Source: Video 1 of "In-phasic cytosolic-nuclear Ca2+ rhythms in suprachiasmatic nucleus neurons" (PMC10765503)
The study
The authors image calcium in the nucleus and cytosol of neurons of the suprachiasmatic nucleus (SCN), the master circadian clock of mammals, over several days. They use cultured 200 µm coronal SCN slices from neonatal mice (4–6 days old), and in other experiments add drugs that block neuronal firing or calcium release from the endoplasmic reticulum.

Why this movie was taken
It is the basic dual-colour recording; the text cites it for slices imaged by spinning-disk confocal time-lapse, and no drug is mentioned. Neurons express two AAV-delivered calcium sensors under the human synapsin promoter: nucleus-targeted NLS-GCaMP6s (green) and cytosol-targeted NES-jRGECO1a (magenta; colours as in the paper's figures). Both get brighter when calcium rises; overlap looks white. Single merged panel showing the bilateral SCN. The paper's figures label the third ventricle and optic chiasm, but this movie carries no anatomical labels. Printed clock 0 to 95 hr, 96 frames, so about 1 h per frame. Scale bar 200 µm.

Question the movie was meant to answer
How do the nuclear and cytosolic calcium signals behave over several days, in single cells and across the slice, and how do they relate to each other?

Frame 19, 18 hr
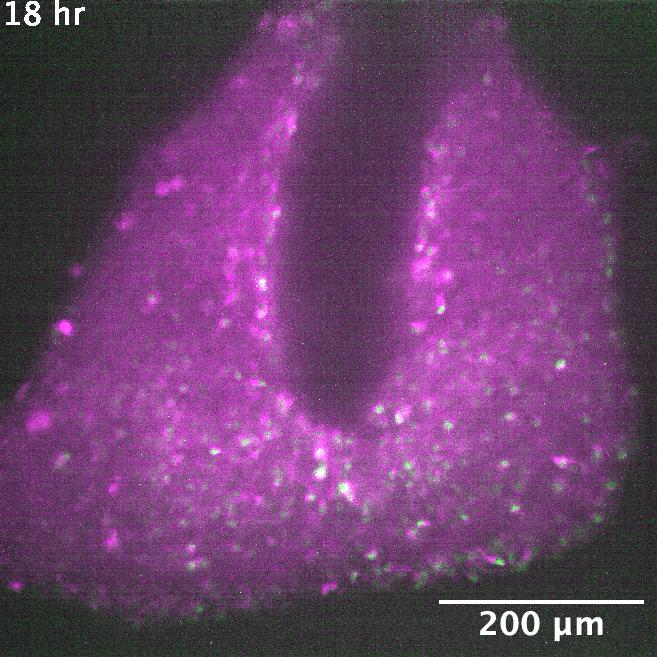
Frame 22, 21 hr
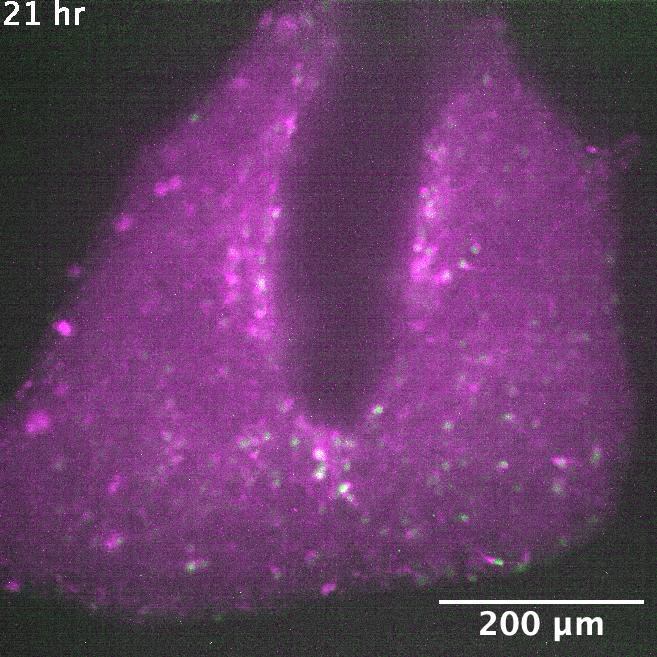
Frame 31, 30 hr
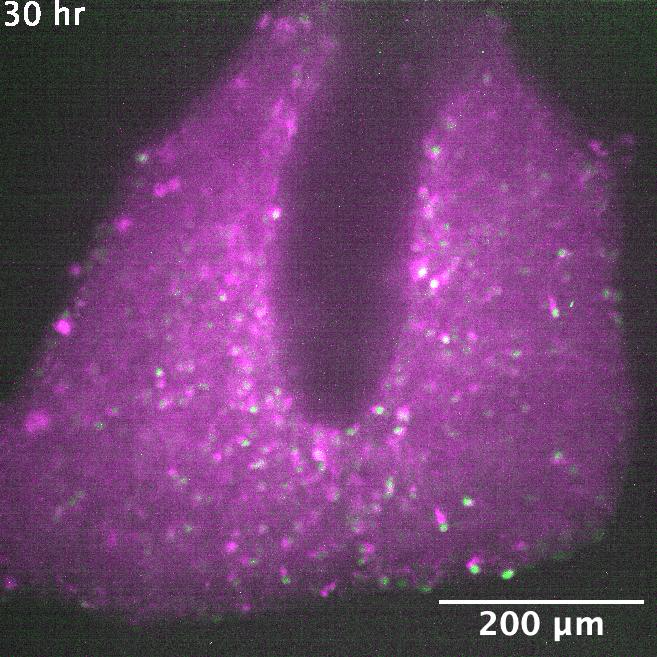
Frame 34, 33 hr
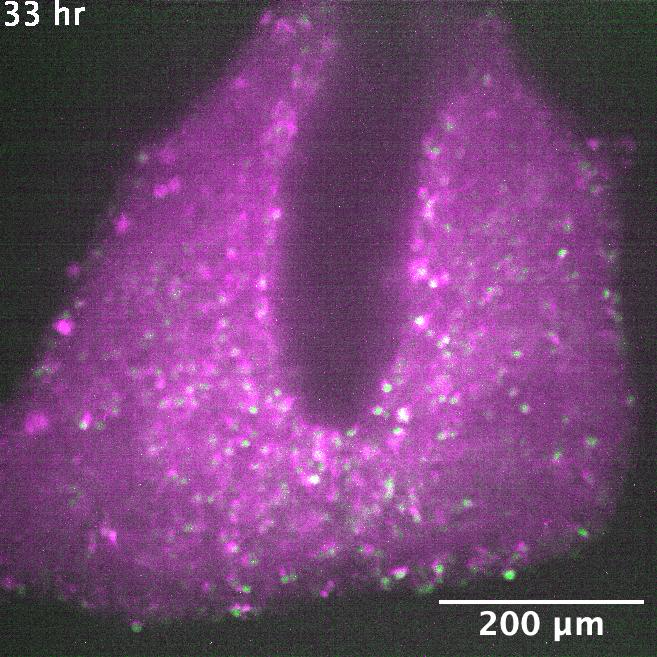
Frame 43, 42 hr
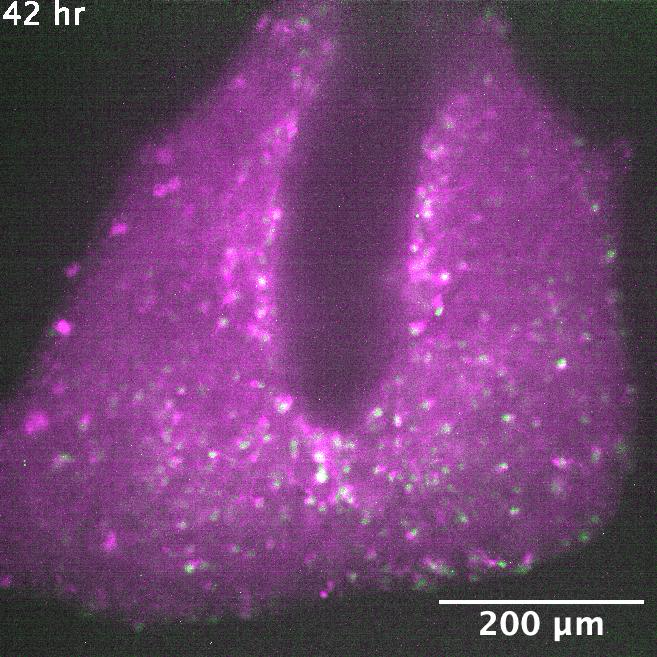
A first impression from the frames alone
One late neuron appears to run at about 25-26 h and delays steadily into the trough. Seen: a sharp, dual-sensor soma at the same place stands out by about 17-18, 42-43, 67 and 94-95 hr, and fades near 1, 24-25, 49-50 and about 74 hr. Onsets average roughly 25-26 h apart and completed exits about 24-25 h, with high phases of about 7 h. A 23 h rhythm would put the fourth onset near 86 hr, but only diffuse signal is there at 88-92 hr. A slow clock is the natural partner to the fast edge neuron, and sits within a few cell widths of cells with other phases. Inference: an intrinsically slow clock partly escaping coupling. Identity rests on position among steady neighbours, and a diffuse cell precedes the sharp one in each cycle, so two overlapping cells at different depths are possible.

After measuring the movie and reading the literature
One clock neuron runs slow beside faster neighbours
In a living slice of the mouse brain's master clock, one nerve cell repeated its daily calcium rise about every 25 hours while the slice as a whole repeated every 23.4 hours, so it ended about 4 to 6 hours later, relative to the slice, than it began over four days.

What cannot be tested comes first. This is one cell, in one slice, over four cycles. No other movie exists, and nothing here isolates the cell, blocks its inputs or images it in depth. Why it runs late is therefore unknown.

The suprachiasmatic nucleus keeps time because thousands of cell clocks hold each other in step. The question is whether one neuron under the ventricle floor really runs slower than the tissue around it.

Over the days filmed, it does. The nucleus is compact and its cytosolic signal caps the same side in all four appearances, so they are very likely one cell. Following it as the tissue creeps about 12 px, nuclear calcium switches on at 16.5, 41.6, 65.9 and 92.8 h and off at 0.1, 23.9, 49.4 and 74.8 h. The cytosolic sensor agrees within about an hour. Four estimates of period lie between 24.9 and 25.3 h, against 23.35 h for the slice.

The best control is the first reader's own worry. The diffuse signal preceding the sharp cell is a second source about 9 px away. Its onsets come every 23.6 h, close to the slice; its offsets are less cleanly fitted, at 24.2-24.3 h. Drift or defocus should have disturbed both. It contaminates the target's rise but not its fall.

Several measurements trim the claim. The delay is not steady: intervals run from 23.8 to 26.8 h, and the first offset interval shows none. Among 241 nuclei the mean period is 23.3 h with SD 0.74 h, much of that measurement error; the target is second longest, at the end of a continuous distribution, with 6 of 241 at about 25 h. Most of the other five have irregular or weak cycles, and some slow cells are early rather than late, so I make no claim about a group. Published slice recordings report single-cell cycle-interval SDs of 0.7 to 1.8 h, so accumulated jitter in a coupled cell is a serious rival. An intrinsically slow clock escaping coupling remains an inference.

All source figures and the supplement were viewed. They show other cells, acrophase maps, phase differences and drug traces, with no single-cell period; the Discussion was not read in full. Period diversity, regional period differences and locally out-of-phase groups are already known. The nearest paper says relative phase does not drift; a sliding cell is the small new part. The deciding experiment is ten or more cycles with z-stacks, asking whether such a cell passes through the population cycle or is pulled back.

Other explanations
1) Cycle-to-cycle jitter or transient re-phasing of a coupled cell, about 0.32. For: 3 intervals per edge, uneven (23.8-26.8 h), no delay in the first offset interval, after-the-fact selection, and published single-cell cycle-interval SD of 0.7-1.8 h in slices (PMC5179103). Against: both edges and both channels agree on the net delay.
2) A slow local cluster on the ventral midline, about 0.08. For: 512,321 (y,x), 30 px away, fits 25.0 h, and 477,320 also fits 25.0 h. Against: 512,321 is weak and its intervals are uneven (onsets 16.9, 40.8, 66.6, 91.3; offsets 20.0, 47.0, 71.5 h); 477,320 mixes several sources and its onsets are irregular (12.7, 36.0, 60.8, 85.6 h). Other neighbours at 24-41 px run 22.4-24.8 h; spatial clustering of period is weak (Moran 0.03-0.07).
3) Different cells mistaken for one, or focus/tissue drift, about 0.04. Against: hourly tracking, unchanged cap geometry, source B at 23.6 h, about 12 px of slow drift that was followed. No z-stack, so a z change is not directly excluded.
4) Saturation or display scaling, about 0.01. At plateau 7-34% of nuclear and 3-62% of red soma pixels clip in sampled frames. Crossings are stable at thresholds 0.6-0.75; at 0.5 the second green onset reads 39.2 h because of source B.

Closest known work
Nearest: PMC8431825 (opened), 'phaseoids', small groups stably out of phase with neighbours in PER2::LUC slices; it says relative phase does not drift, citing Yamaguchi 2003. Same: neighbours in different phase. Left as new: one cell whose phase slid over four cycles, in nuclear and cytosolic calcium.
PMC5179103 (opened): single-cell PER2::LUC in mouse slices, cells accepted at 20-28 h, cycle-interval SD 0.7-1.8 h. Same: variable cell periods in an intact slice. Differs: averages, no calcium, no individual drifting cell in the passages read.
PMC9578605 (opened): short- and long-period regions in rat slices, exposed by forskolin; cites Koinuma 2013 for coronal slices. Differs: regional, drug-uncoupled.
PMC9543151 (opened): single-cell period variability in mouse explants after a light shift.
PMC6301697 (opened): neonatal wild-type slices show a sharp period distribution.
PMC9896879 (opened): cites neurons with extreme phase lag.
PMC10465001 (opened): states that intrinsic cellular periods vary considerably.
PMC5562299 (opened) and PMC2953532 (opened): nothing on this point in the passages read.
PMC4761972 (abstract only): intrinsic periods 22-28 h.

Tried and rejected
Cell swap or hand-over with source B: rejected by three-source fits and by offsets, when B is dark. Drift: tracked. Duplicate frames: none seen, frame differences are smooth. Saturation: measured. Unique outlier: rejected, tail of 241 cells. Regional slow patch: weak at most. Group claim for late midline cells: dropped, because of the six cells at about 25 h, 477,320 has irregular onsets, 512,321 is weak, and 509,513 and 574,512 each have one atypical cycle. Cell 577,276 (24.9 h; onsets 18.7, 44.4, 70.5, 94.4 h) looks similar, but it is far away and dim. Desynchronising slice: order parameter falls only 0.46 to 0.41, and is extrapolated from fitted periods. The first reader's 'only diffuse signal at 88-92 hr' is right: it is source B; the target returns at 92-93 h, not 94-95. Raw fixed-disc traces gave false onsets near 38, 62 and 85 h from B.

